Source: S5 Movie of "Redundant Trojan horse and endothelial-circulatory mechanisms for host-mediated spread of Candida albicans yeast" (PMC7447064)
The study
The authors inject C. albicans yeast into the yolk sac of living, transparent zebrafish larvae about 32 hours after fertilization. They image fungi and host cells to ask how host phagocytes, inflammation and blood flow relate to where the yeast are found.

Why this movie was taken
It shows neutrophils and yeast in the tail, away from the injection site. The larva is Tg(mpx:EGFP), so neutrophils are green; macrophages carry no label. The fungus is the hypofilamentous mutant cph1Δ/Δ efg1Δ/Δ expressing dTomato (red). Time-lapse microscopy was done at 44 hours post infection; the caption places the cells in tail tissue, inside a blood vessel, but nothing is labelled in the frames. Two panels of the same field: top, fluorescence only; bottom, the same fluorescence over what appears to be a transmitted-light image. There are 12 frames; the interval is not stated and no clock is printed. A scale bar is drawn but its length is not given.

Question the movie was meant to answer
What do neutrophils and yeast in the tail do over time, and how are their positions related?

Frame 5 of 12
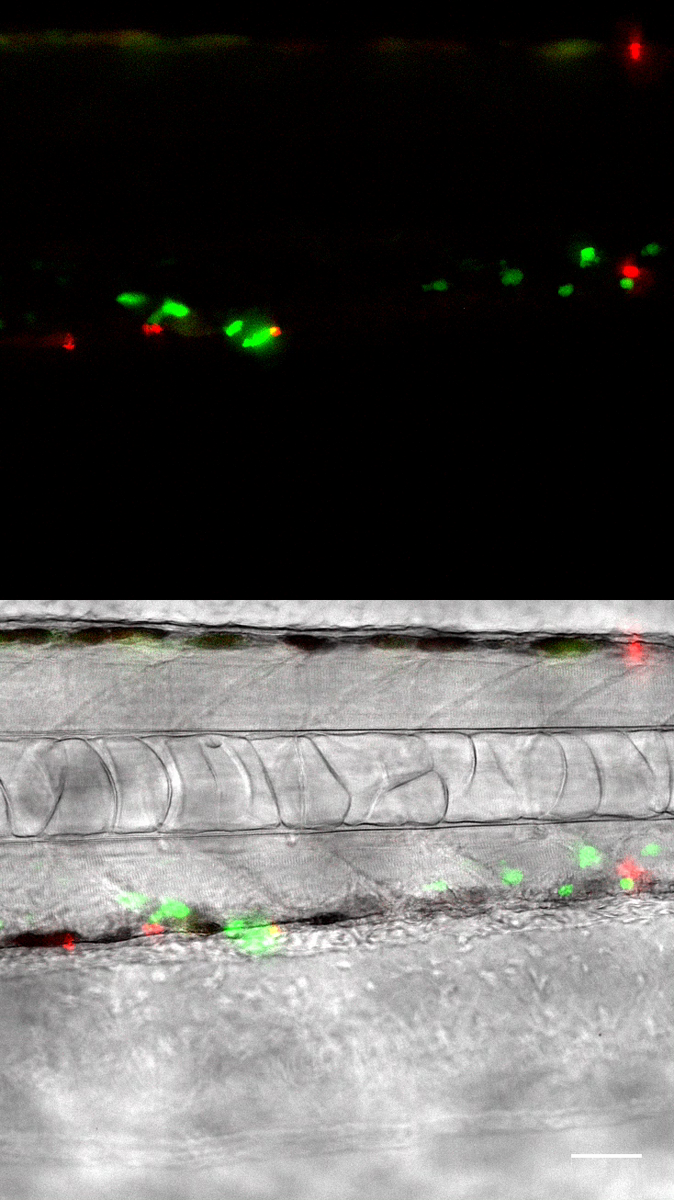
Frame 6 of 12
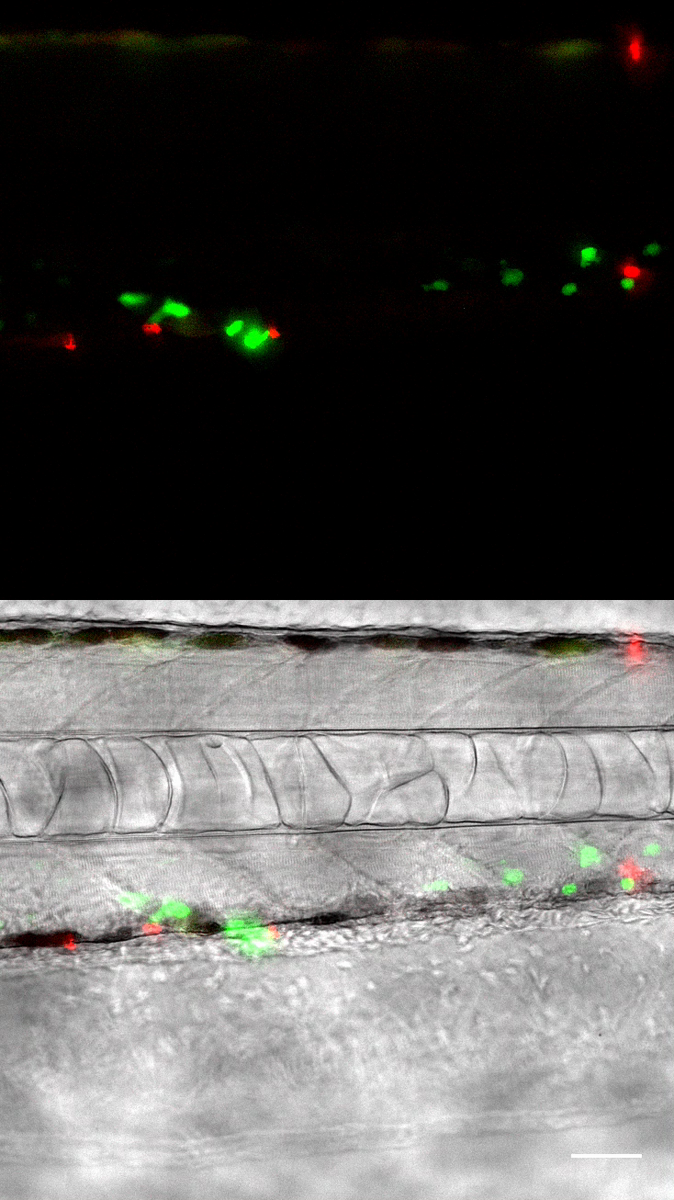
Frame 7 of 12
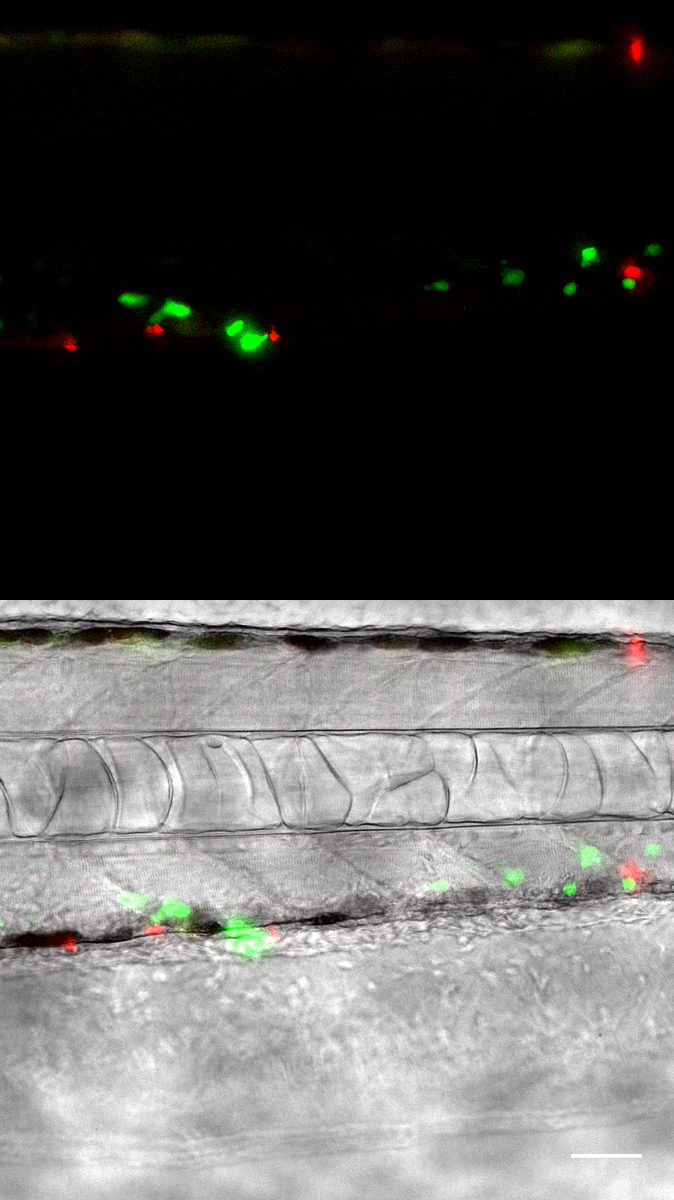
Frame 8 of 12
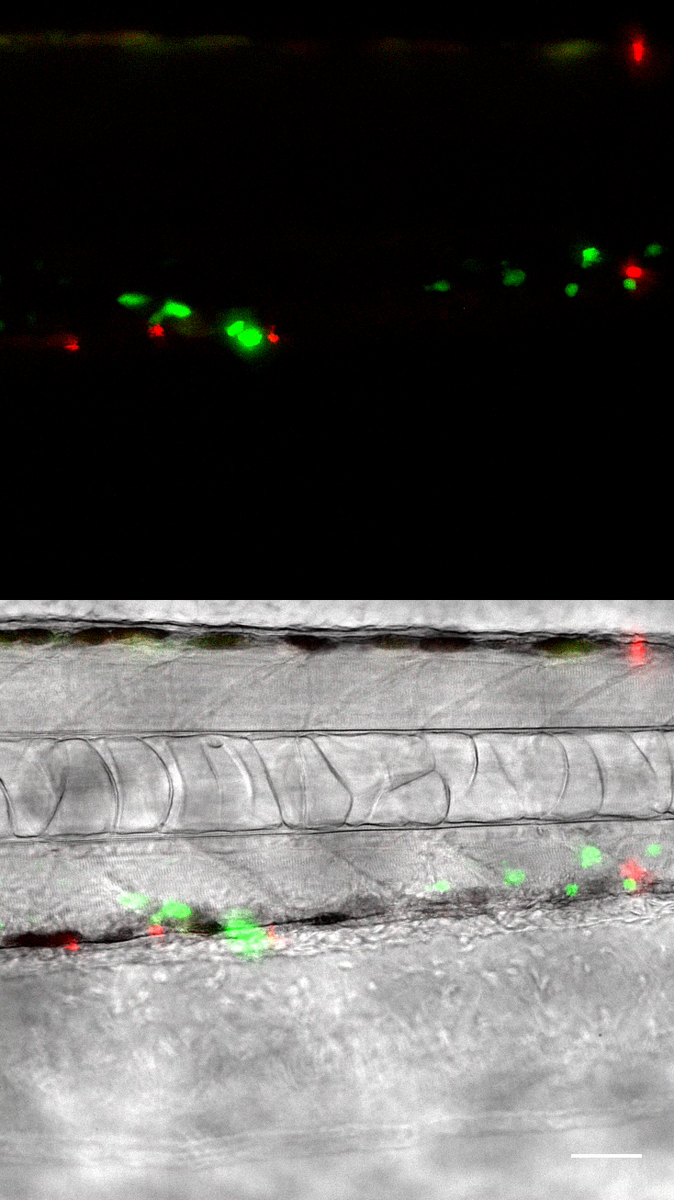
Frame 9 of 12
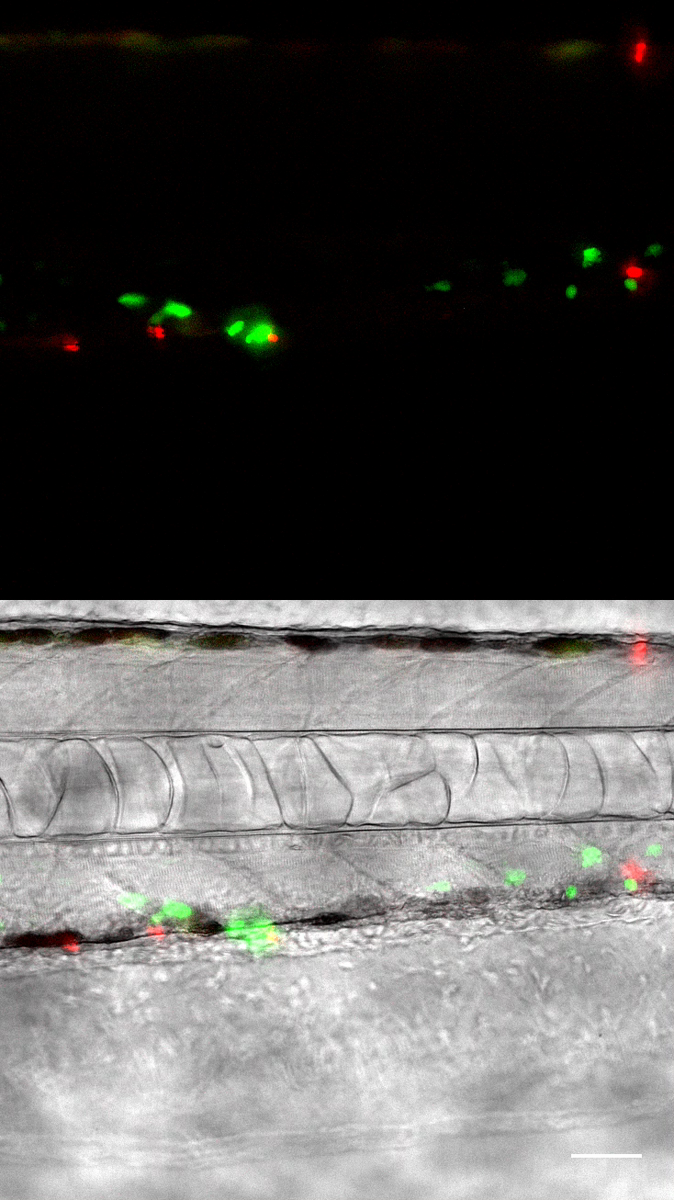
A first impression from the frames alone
A neutrophil crosses a yeast cluster, separates, rounds up, then reverses back to the same cluster. Seen: the neutrophil passes over the yeast (frames 2-5), withdraws until a gap is visible (7-8), loses its elongated shape beside a neighbour, then stretches back over the same yeast from the opposite side (9). The yeast barely moves meanwhile, so the cell made both approaches. Established: neutrophils can repolarise and follow persistent local cues. Inference: the cell may be revisiting a target it failed to ingest, or an unlabelled macrophage holding that target. A reversal centred on the target differs from both stable phagocytosis and simple passage. Vessel confinement or random back-and-forth crawling could also produce it, and this is one cell.

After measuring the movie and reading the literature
Neutrophil crosses, leaves and re-overlaps one yeast cluster
In one infected zebrafish larva, one neutrophil slid over a small clump of yeast, pulled just clear of it, and swung back by about a third of its length to overlap it again, but nothing shows that the yeast drew it back.

First, what cannot be shown. Whether the yeast drew this neutrophil back needs depth, macrophage and vessel labels and inert targets, and this movie has none. The one control that could be run came out against it: in the paper's S12 movie neutrophils reversed in 9 of 10 mobile yeast-free windows and 14 of 36 near yeast; in S18, 1 of 3 and 1 of 5. That control is weak (automatic tracks, few yeast-free windows, a drug-treated larva, another site), but it gives no support to a yeast-centred return.

What is seen is one event by one cell in one movie. After drift correction a neutrophil travels about 50 px along the upper border of the ventral channel, covering a small yeast cluster completely in frames 3-4, and pulls clear. Frames 7 and 8 show gaps of 3 and 7 px. The cell is then compact and against a stationary neighbour. In the next frame it reverses by 9.8 px and overlaps the yeast from the other side. The yeast moved less than 1 px in that step, so the cell made the return. Most other neutrophils in the field stay within 2.5 px.

Two details change the picture. The yeast is not a fixed post: it descends about 12 px, is drawn into a teardrop with a dorsal stalk in frames 6-9, and later shifts 11 px to the side where the neutrophil sits. Yet the steps of cell and yeast do not match, so pulling by the neutrophil is not shown. Flow or an unlabelled macrophage are open possibilities; the paper's Fig 3D has about 80% of disseminated yeast in control larvae inside or touching a phagocyte. Also, the gap sits in the glare of a saturated cell, so a thin link may have persisted.

The path is almost one-dimensional and its way forward is occupied, so any step back leads to the yeast. Another moving neutrophil in this field, far from yeast, also turned back by a smaller amount. Ordinary exploratory movement with loose contact is the best account, about 62%. Continued attachment with recoil is the main rival, about 23%; directed return about 10%.

The source paper says only that neutrophils interact with yeast in the tail. Figs 1-3 and S8 Fig show no such sequence. The nearest paper opened tracks U-turns of zebrafish neutrophils around wounds; contact with Candida without ingestion is also published. What remains new is a single well-resolved sequence, not a demonstrated behaviour.

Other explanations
1. Continued attachment with recoil, no true separation (about 23%). For: a narrow neutrophil tail points at the yeast in frames 6-7; the yeast is drawn out in frames 6-9; cell and yeast both end displaced to the same side in frames 9-12. Against: gap of 7 px and no tail in frame 8; the stalk points dorsally, not at the neutrophil; step-by-step movements do not match (x -0.63, y -0.06).
2. Directed return to a target not ingested or held by an unlabelled macrophage (about 10%). For: same cluster, then lasting overlap. Fig 3D shows that about 80% of disseminated yeast area in control larvae is inside or touching a phagocyte, so a macrophage holding this yeast is quite plausible. Against: 1 event, one-dimensional path blocked by a neighbour, and reversals not more common near yeast (14 of 36 against 9 of 10). A macrophage holder would not by itself show that the return was directed.
3. Projection overlap at different depths, or passive displacement by flow or pulsation (about 5%). For: no depth data; vessel region flickers more than yolk (15-20 against 5 grey levels). Against: other cells beside the vessel do not move.
Drift, repeated frames and bleaching (green -36%) do not produce the reversal.

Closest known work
Nearest, opened: PMC9225946. Same: tracked neutrophils in zebrafish larvae, with U-turns scored before and after a wound gradient, so reversal needs no microbe. Differs: wound, interstitial tissue, no yeast.
PMC6520444 (opened): neutrophils contacting, ingesting (about 65-72% of interacting cells) or wrapping Candida in zebrafish swimbladder. Same: contact without ingestion. Differs: no return sequence in the passages read.
PMC6746390 (opened): tethered neutrophil-to-macrophage transfer of fungal spores. Same: drawn-out contacts. Differs: macrophage labelled, transfer seen.
PMC4466529 (opened): pseudopods retract and re-extend towards fungal particles moved around human neutrophils in vitro. Differs: target moved by pipette.
PMC12077120 (opened): Candida mutants and phagocytosis; no such sequence in passages read.
Left as new: only the single in vivo sequence of full crossing, brief gap and re-overlap of one tail yeast cluster.

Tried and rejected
Drift was measured and removed. Low-threshold (150) centroids were rejected in frames 7, 8, 11, 12, where the cell merges with its neighbour. The first crops cut off the cell. One plotting script failed and was rerun. My earlier suggestion that the neutrophil tows the yeast was tested and not supported: step correlation -0.63 in x, -0.06 in y. Reversal control: 14 of 36 near yeast against 9 of 10 yeast-free in S12, against a yeast-centred return; S2 had no mobile windows. The criterion flags the S5 cell. I saw no unlabelled macrophage outline in the transmitted-light crops, which cannot exclude one.

